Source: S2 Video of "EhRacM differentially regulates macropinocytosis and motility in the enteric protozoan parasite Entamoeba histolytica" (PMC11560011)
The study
The authors ask which Rho/Rac small GTPases, a family known for regulating the actin cytoskeleton, take part in macropinocytosis (bulk uptake of fluid) in the parasitic amoeba E. histolytica. They use gene silencing, uptake and motility assays, live imaging and a search for binding proteins. EhRacM is one of the GTPases studied.

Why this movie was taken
It is part of the basic description of where EhRacM is in the cell. Live trophozoites (strain HM-1:IMSS cl6) overexpress EhRacM with GFP fused to its N-terminus (green). They were left on a glass-bottom dish in filtered BIS culture medium, covered with a coverslip, and filmed by spinning disk confocal microscopy with a 60x oil objective. No fluorescent dextran or actin dye is mentioned for this movie. Single panel, 439 frames; the frame interval is not stated and no clock is printed. Scale bar 20 µm.

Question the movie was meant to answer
Where is GFP-EhRacM within living, unfixed trophozoites, and does its distribution change over time?

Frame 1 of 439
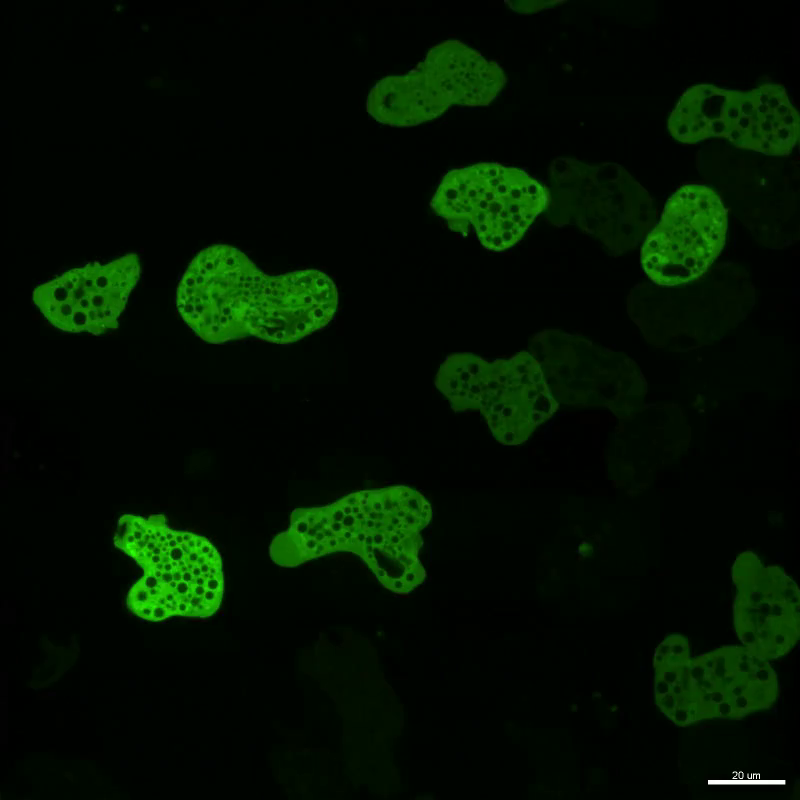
These *Entamoeba histolytica* trophozoites are crawling-type, feeding cells, and most of their GFP-EhRacM is spread through the cytosol. Rho/Rac GTPases typically cycle between an inactive, largely soluble GDP form and an active GTP form that sits on membranes, usually through a C-terminal lipid, and steers actin. The N-terminal GFP leaves that tail free. The tag reports where the protein is, not whether it is active, and overexpression may enlarge the soluble pool. In other work, tagged EhRacM reaches macropinosomes mainly after their actin coat is lost and is absent from forming cups, while the endogenous protein also marks the cell periphery and pseudopods (PMC13327543). A cup without an EhRacM rim could therefore still be a cup.

The cytosol is packed with round vacuoles that exclude GFP, as expected in an amoeba that continually takes in fluid and food. Without dextran, macropinosomes cannot be told from other compartments. Most vacuoles lack an obvious GFP-EhRacM rim. In one long, two-lobed cell, bright streaks and patches lie beside slit-like, GFP-poor zones in one lobe. One strongly expressing cell has a cavity partly enclosed by a protrusion, possibly an uptake cup. Its neighbour bears a rounded, vacuole-free lobe evenly filled with GFP, slightly dimmer than the cytosol between its vacuoles. This is consistent with a bleb-like pseudopod: in *Entamoeba*, actomyosin-generated pressure commonly pushes such blebs out. Cells differ widely in brightness, probably from uneven expression and, for the faintest, focal position.

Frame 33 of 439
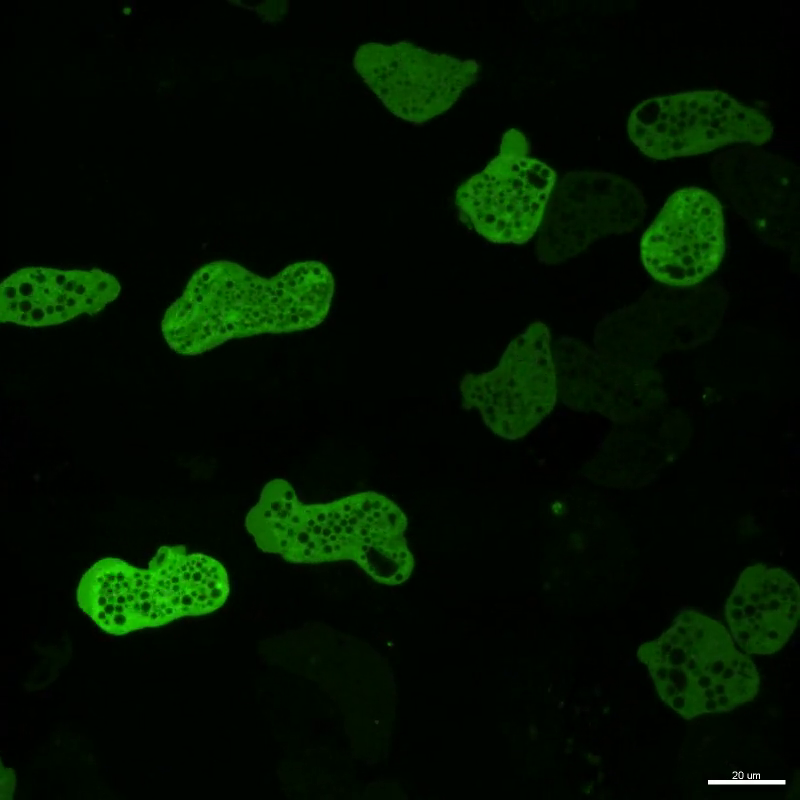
The trophozoites are migrating by blebbing, and GFP-EhRacM mostly flows with their cytosol. The cell that began with a clear lobe fills it with vacuolated endoplasm, then pushes out another lobe in a new direction and a third beside it; vacuoles are now entering these too. This order fits pressure pushing cytosol out first and granular contents following. The clear lobes are even up to their edge and about one-eighth dimmer than the cytosol between vacuoles, so nothing suggests EhRacM recruitment to them. The deficit may mean that lobes are thinner, or that endoplasmic membranes hold back some EhRacM.

The brightest cell extends its opposite lobe into a broad front with a clear cap, while its presumed cup shrinks to a knobbly remnant. I therefore favour a retracting, folded rear over an uptake cup there.

A better uptake candidate is the cell touching a faint neighbour: a clear lobe rose at the contact, then a large cavity appeared at that corner and persists. The lobe may have enclosed fluid, though a vacuole moving into focus is possible. Without tracer, neither is proven.

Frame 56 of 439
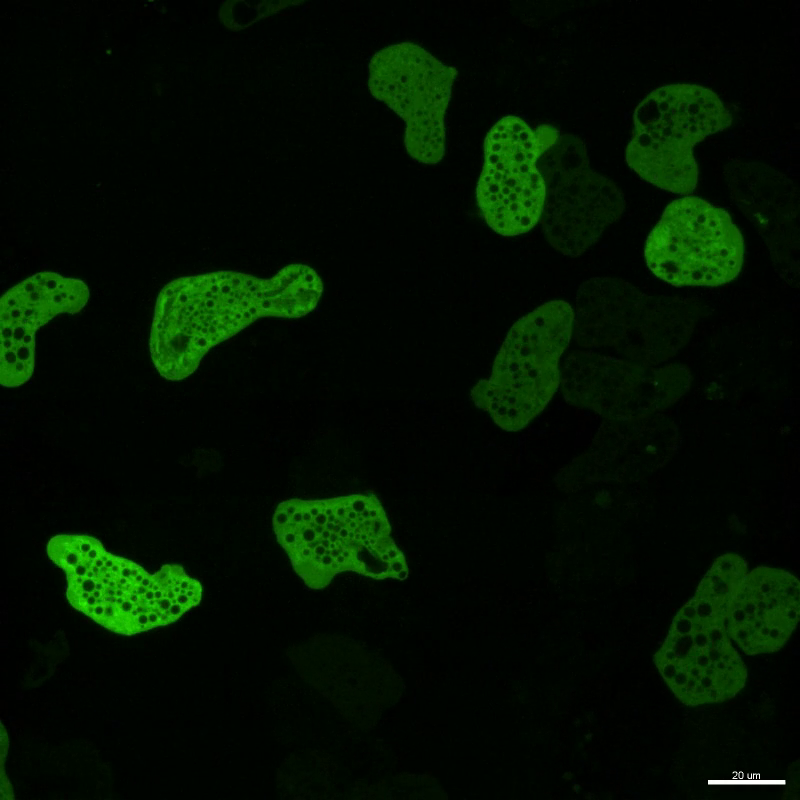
The trophozoites keep steering by replacing lobes, and vacuolated endoplasm soon follows. The brightest cell's clear cap fills with vacuoles, then a narrower lobe leaves the same end while the knobbly remnant stays opposite, supporting a rear there. The cell at the left edge and two near the top push lobes out sideways. GFP-EhRacM enters these lobes without a distinct edge band, so bulk cytosolic flow explains most of its redistribution.

The exception is the long cell with two lobes. Bright streaks flank slit-like, GFP-poor zones along its broad end and, as at the start, within its opposite lobe. EhRacM may be gathering on folded membranes or flattened compartments, but cytosol squeezed between them could look the same without a membrane marker.

The uptake candidate beside the faint neighbour flows into its clear lobe and its corner cavity is no longer evident; it may have shrunk, emptied or left focus. A new lobe rises at the contact, so uptake there remains unproven.

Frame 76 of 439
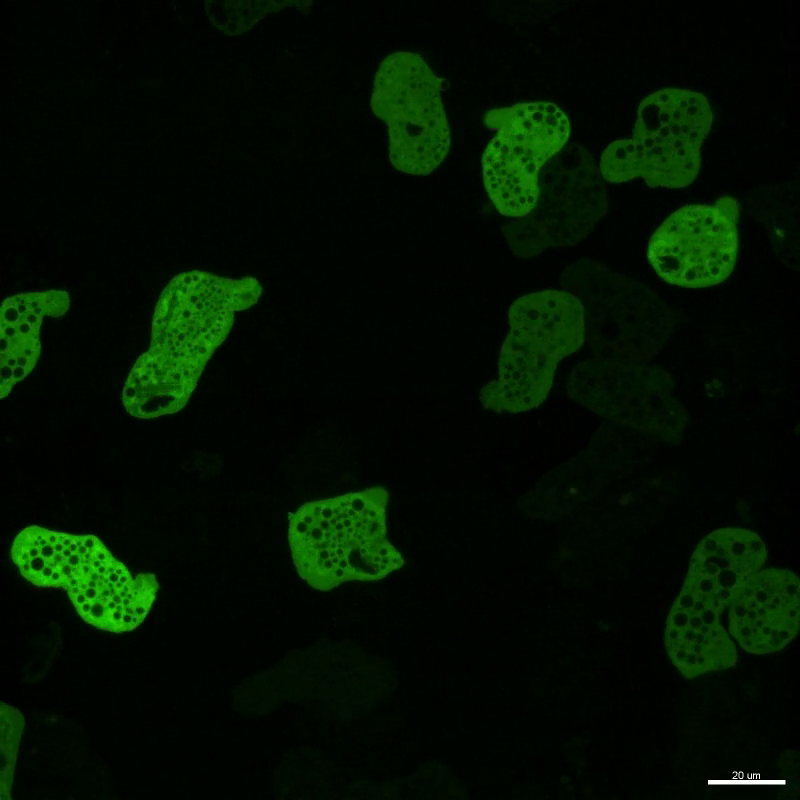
The long cell commits to one front: its lower lobe advances and takes in endoplasm while the opposite lobe shortens, as expected when cytosol is drawn from a retracting end. A diffuse dark patch in the advancing lobe sharpens into a large GFP-poor cavity, reaches near the tip, then flattens and becomes irregular. It could be a newly formed macropinosome or an existing vacuole moving into focus; no open cup is visible. Its margin is not clearly brighter than the cytosol, so stable EhRacM recruitment there is unsupported. Streaks fade as the opposite lobe shrinks but persist along the flank, so they may follow folded or compressed regions.

Beside the faint neighbour, the contact lobe briefly shows a cavity, fills with vacuoles and becomes a broad front, then a clear lobe appears on the other side. This weakens my uptake reading in favour of motility. The brightest cell keeps advancing opposite its knobbly rear, and the rounded cell sprouts a clear bleb.

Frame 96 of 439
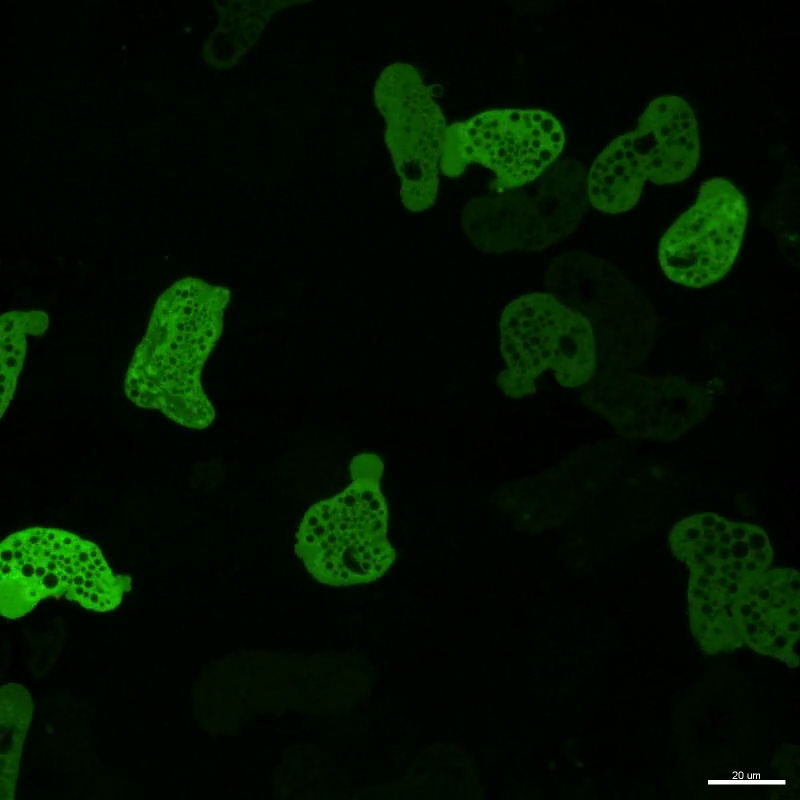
The trophozoites keep turning by blebbing, and GFP-EhRacM still follows the cytosol. The central cell shows the process best: a narrow tip swells into a rounded, vacuole-free bleb while vacuoles stay behind its neck. Probably pressure forces cytosol through a local gap where membrane has detached from cortex. The bleb shows no bright EhRacM edge. The cell's irregular cavity persists, so it is not a fleeting cup. The brightest cell refills its clear cap with vacuoles, then bends as another lobe emerges beside it; its knobbly end narrows to a tuft, strengthening the rear (uroid) reading. The rounded cell broadens its bleb and elongates.

In the long cell, the large cavity flattens and disappears within a few frames, then the same end bends into a new lobe. The cavity may have emptied, deformed or left focus; maturation as a macropinosome is unsupported. Flank streaks and bright patches remain, so local EhRacM enrichment on folded membranes is still possible, but compressed cytosol could explain them.

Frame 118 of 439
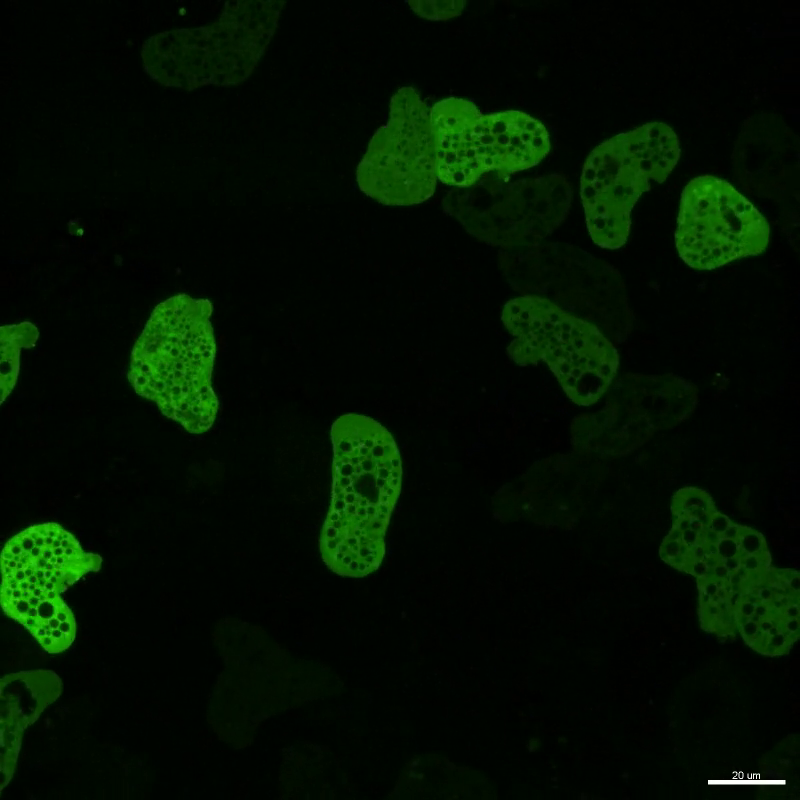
The trophozoites complete the bleb-to-pseudopod cycle, and GFP-EhRacM still behaves mainly like a cytosolic protein. In the central cell, the narrow bleb neck widens, vacuoles stream through, and the whole body draws out into one elongated cell with a fresh clear cap. Reopening the neck probably lets contraction at the rear drive endoplasm forward. The irregular cavity is lost from the rear and a large one later appears mid-body; it may be the same compartment carried forward, but its continuity is not visible.

The cell beside the faint neighbour briefly encloses medium. Its clear lobe, already pressed against the smooth cell, curls toward its own small tuft, and the neighbour closes the open side. The pocket narrows and then disappears as the neighbour bulges into it, with no vacuole visibly left behind, so the medium was more likely squeezed out than taken up. No bright EhRacM edge forms around it.

The brightest cell sends its vacuoles into the new side lobe and bends sharply, leaving vacuole-poor cytosol beside the tuft. Brightness there need not mean EhRacM recruitment to the uroid. The streaked long cell compacts with little net travel, and its streaks become less distinct. At lower right, a lobe forms with a dark arc near its tip, a possible uptake structure but without a clearly EhRacM-rich rim.

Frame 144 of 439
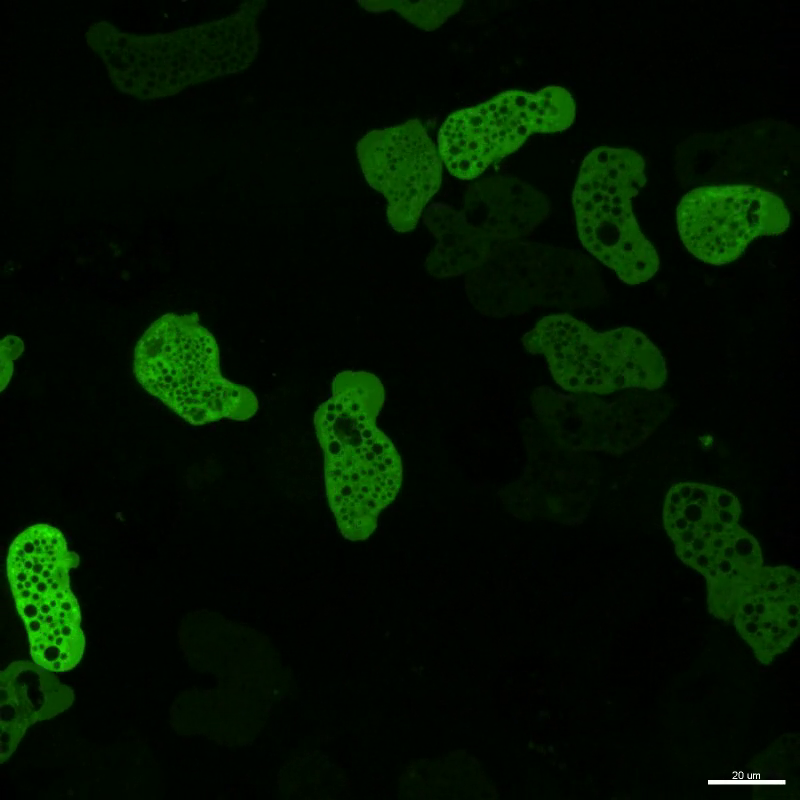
The trophozoites keep redirecting pressure-driven blebs, and GFP-EhRacM follows the cytosol without lasting edge enrichment. The vacuolated cell beside the faint neighbour fills a clear lobe it had raised against the smooth elongated cell, then blebs on the far side; vacuoles pass the neck, and the whole cell stretches that way while its contact with the smooth cell narrows. That lobe was therefore probably a discarded front. It lies against a different cell from the earlier corner cavity, so it does not settle whether fluid was taken up there. The smooth cell also switches polarity, losing its upper lobe as one emerges opposite.

Cavities travel with this flow. The central cell's irregular cavity stays visible as it shifts toward a new bleb, supporting forward transport of an existing compartment. Another migrating cell shows a large cavity flattening as a bleb opens beside it, then disappearing; deformation, emptying or loss of focus all fit. None has a convincing EhRacM-rich rim.

The brightest cell straightens and advances away from its tuft, which shrinks to a nub on its flank. The streaked cell finally commits to a clear side lobe.

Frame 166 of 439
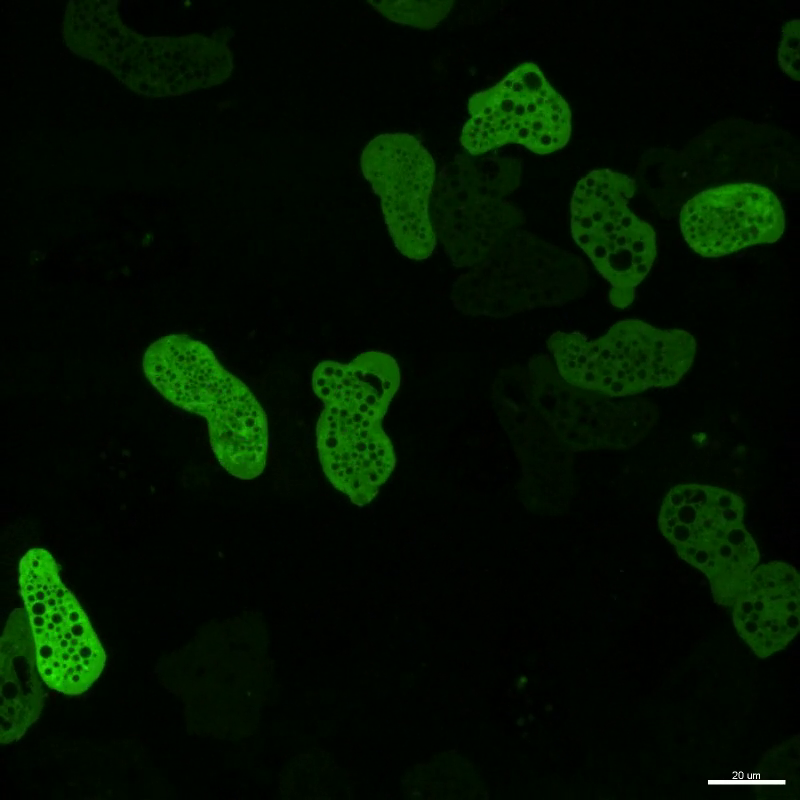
The trophozoites convert blebs into whole-cell advance, still without a lasting GFP-EhRacM-rich edge. The streaked cell's clear side lobe fills with vacuoles, curves, and receives so much endoplasm that the cell becomes a two-lobed cylinder. A diffuse GFP-poor patch fades from its rear, while streaks and bright patches reappear in the advancing lobe. I had linked the streaks to folded or compressed regions of a shrinking lobe; that is now too narrow. Shear of cytosol between flattened compartments or local membrane enrichment could each explain them.

The central cell splits its front: one branch fills with vacuoles, and the other takes in the large irregular cavity, which elongates near the tip. This strengthens the case for an existing compartment carried and deformed by flow, with no convincing EhRacM rim.

The brightest cell broadens its front, tapers its rear and loses the lateral nub. The former uptake candidate turns and pulls away from the smooth cell, while the faint neighbour pushes up beneath it again.

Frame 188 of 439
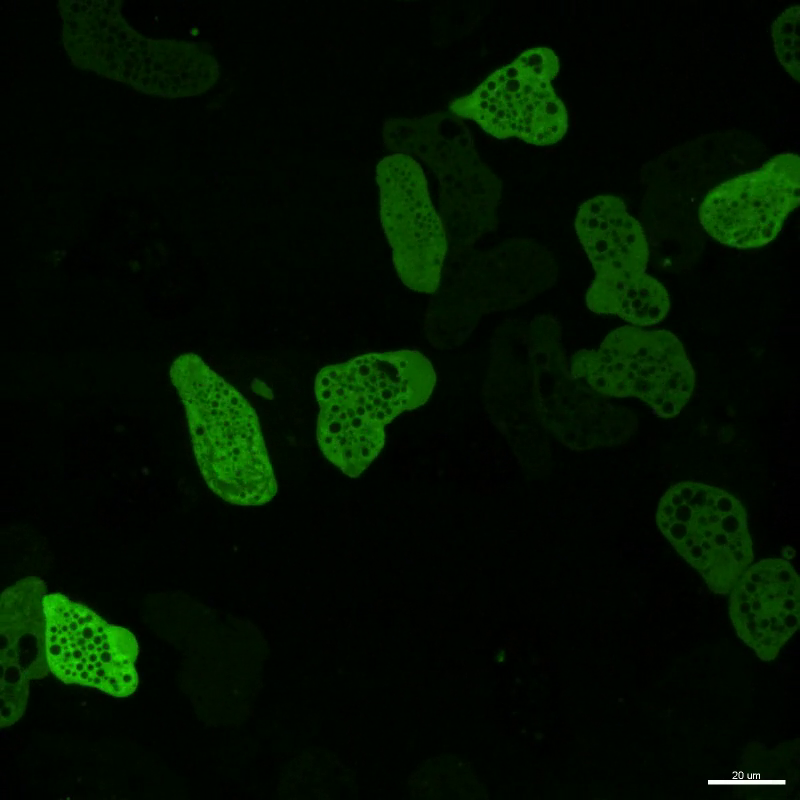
The trophozoites turn by opening a new bleb while the rear contracts, and GFP-EhRacM moves with the cytosol. In the brightest cell, a small clear bleb buds from one corner of the broad front, swells, then takes in vacuoles as a second clear bleb opens beside it. Meanwhile its tapered rear shortens and becomes vacuole-poor, consistent with contraction there driving endoplasm forward. Neither bleb has a bright EhRacM edge.

The central cell resolves its split front: the branch ahead of the cavity grows a large clear cap, while the other branch merges into the body and the rear shortens. Its cavity stays behind the cap and becomes less distinct, with no clear EhRacM rim.

In the streaked cell, the front broadens and the rear narrows; streaks spread through the front as isolated bright patches fade. This fits shear among compressed compartments, though membrane enrichment remains possible. In the smooth elongated cell near the top, a cavity briefly appears near the lower tip, then vanishes; uptake, emptying or focus could explain it.

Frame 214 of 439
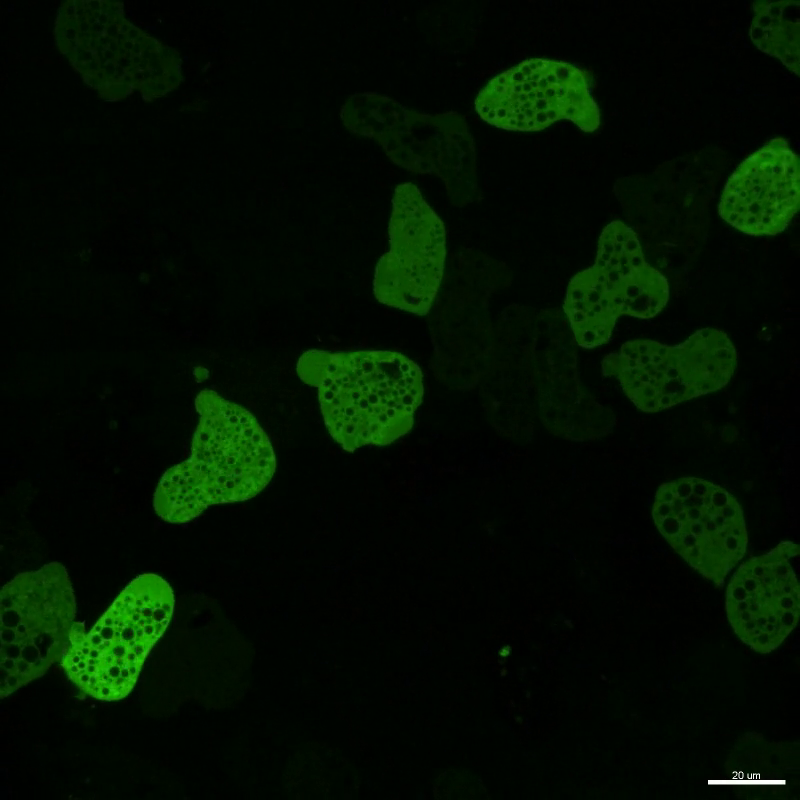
The trophozoites again turn one bleb into the whole front, and GFP-EhRacM goes with the cytosol. In the brightest cell, the two corner blebs give way to one clear lobe; its neck then widens, vacuoles stream in and the body becomes a cylinder. A ragged tuft forms at the opposite end against its neighbour, probably a new uroid. The central cell refills its right cap with vacuoles, then blebs from the opposite side, so front and rear are not fixed. Neither clear lobe has a brighter EhRacM edge.

The streaked cell is informative: its front streaks fade to an arc, then largely disappear as a side bleb opens and draws in endoplasm. This favours compressed compartments relaxing over stable EhRacM recruitment, though transient binding remains possible.

In the smooth elongated cell, a round cavity reappears near the lower tip, then flattens beside a new lobe. It lasts longer than before, but no open cup or EhRacM-rich rim shows, so uptake remains unproven.

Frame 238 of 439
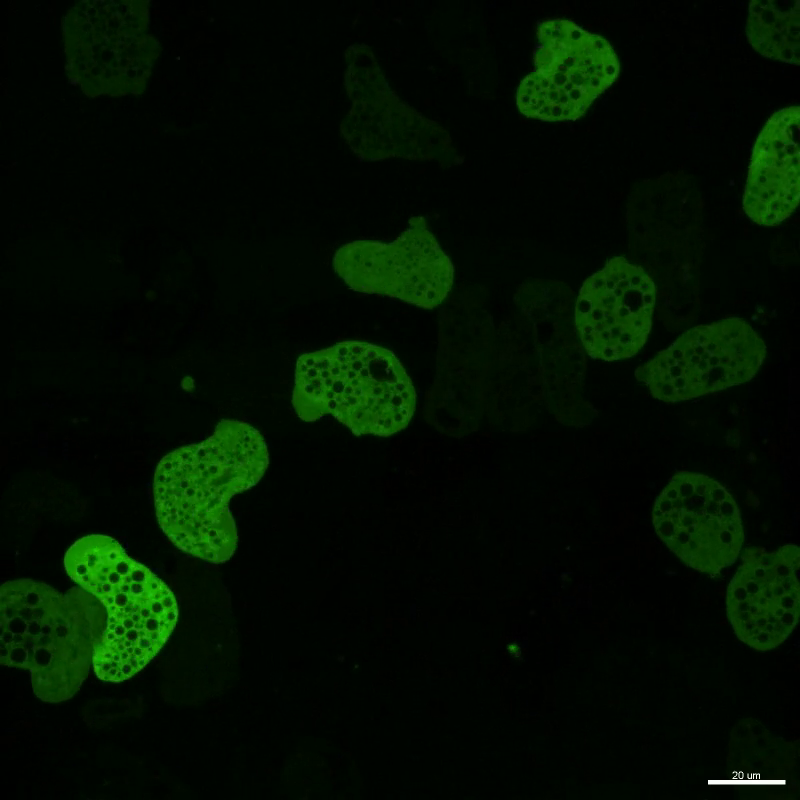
The trophozoites keep replacing one front with another, and GFP-EhRacM goes with the cytosol. The brightest cell bulges a clear bleb sideways from its cap, bends around it and then sends vacuoles in, making a new front. Its ragged tuft smooths away while the neighbour pushes a lobe into the resulting hollow, so the uroid I inferred was short-lived at best.

The streaked cell adds a clear lobe at its lower end that fills with endoplasm. As the body bends, long dark streaks reappear through the waist and opposite lobe, then weaken. This reversibility fits deformation of internal compartments better than stable EhRacM recruitment.

The central cell's large cavity persists and looks rounder while the left bleb fills and another opens below. The smooth cell's tip cavity vanishes before its side lobe grows; emptying or loss of focus remains possible. The three-lobed cell at the right rounds up, and its notch closes beside a prominent cavity. That cavity did not form by trapping fluid in the notch: an irregular dark compartment already lay in that lobe, among clustered vacuoles, and becomes rounder before the lobes merge. Fusion of the clustered vacuoles probably enlarged it. No cavity has a convincing EhRacM-rich rim.

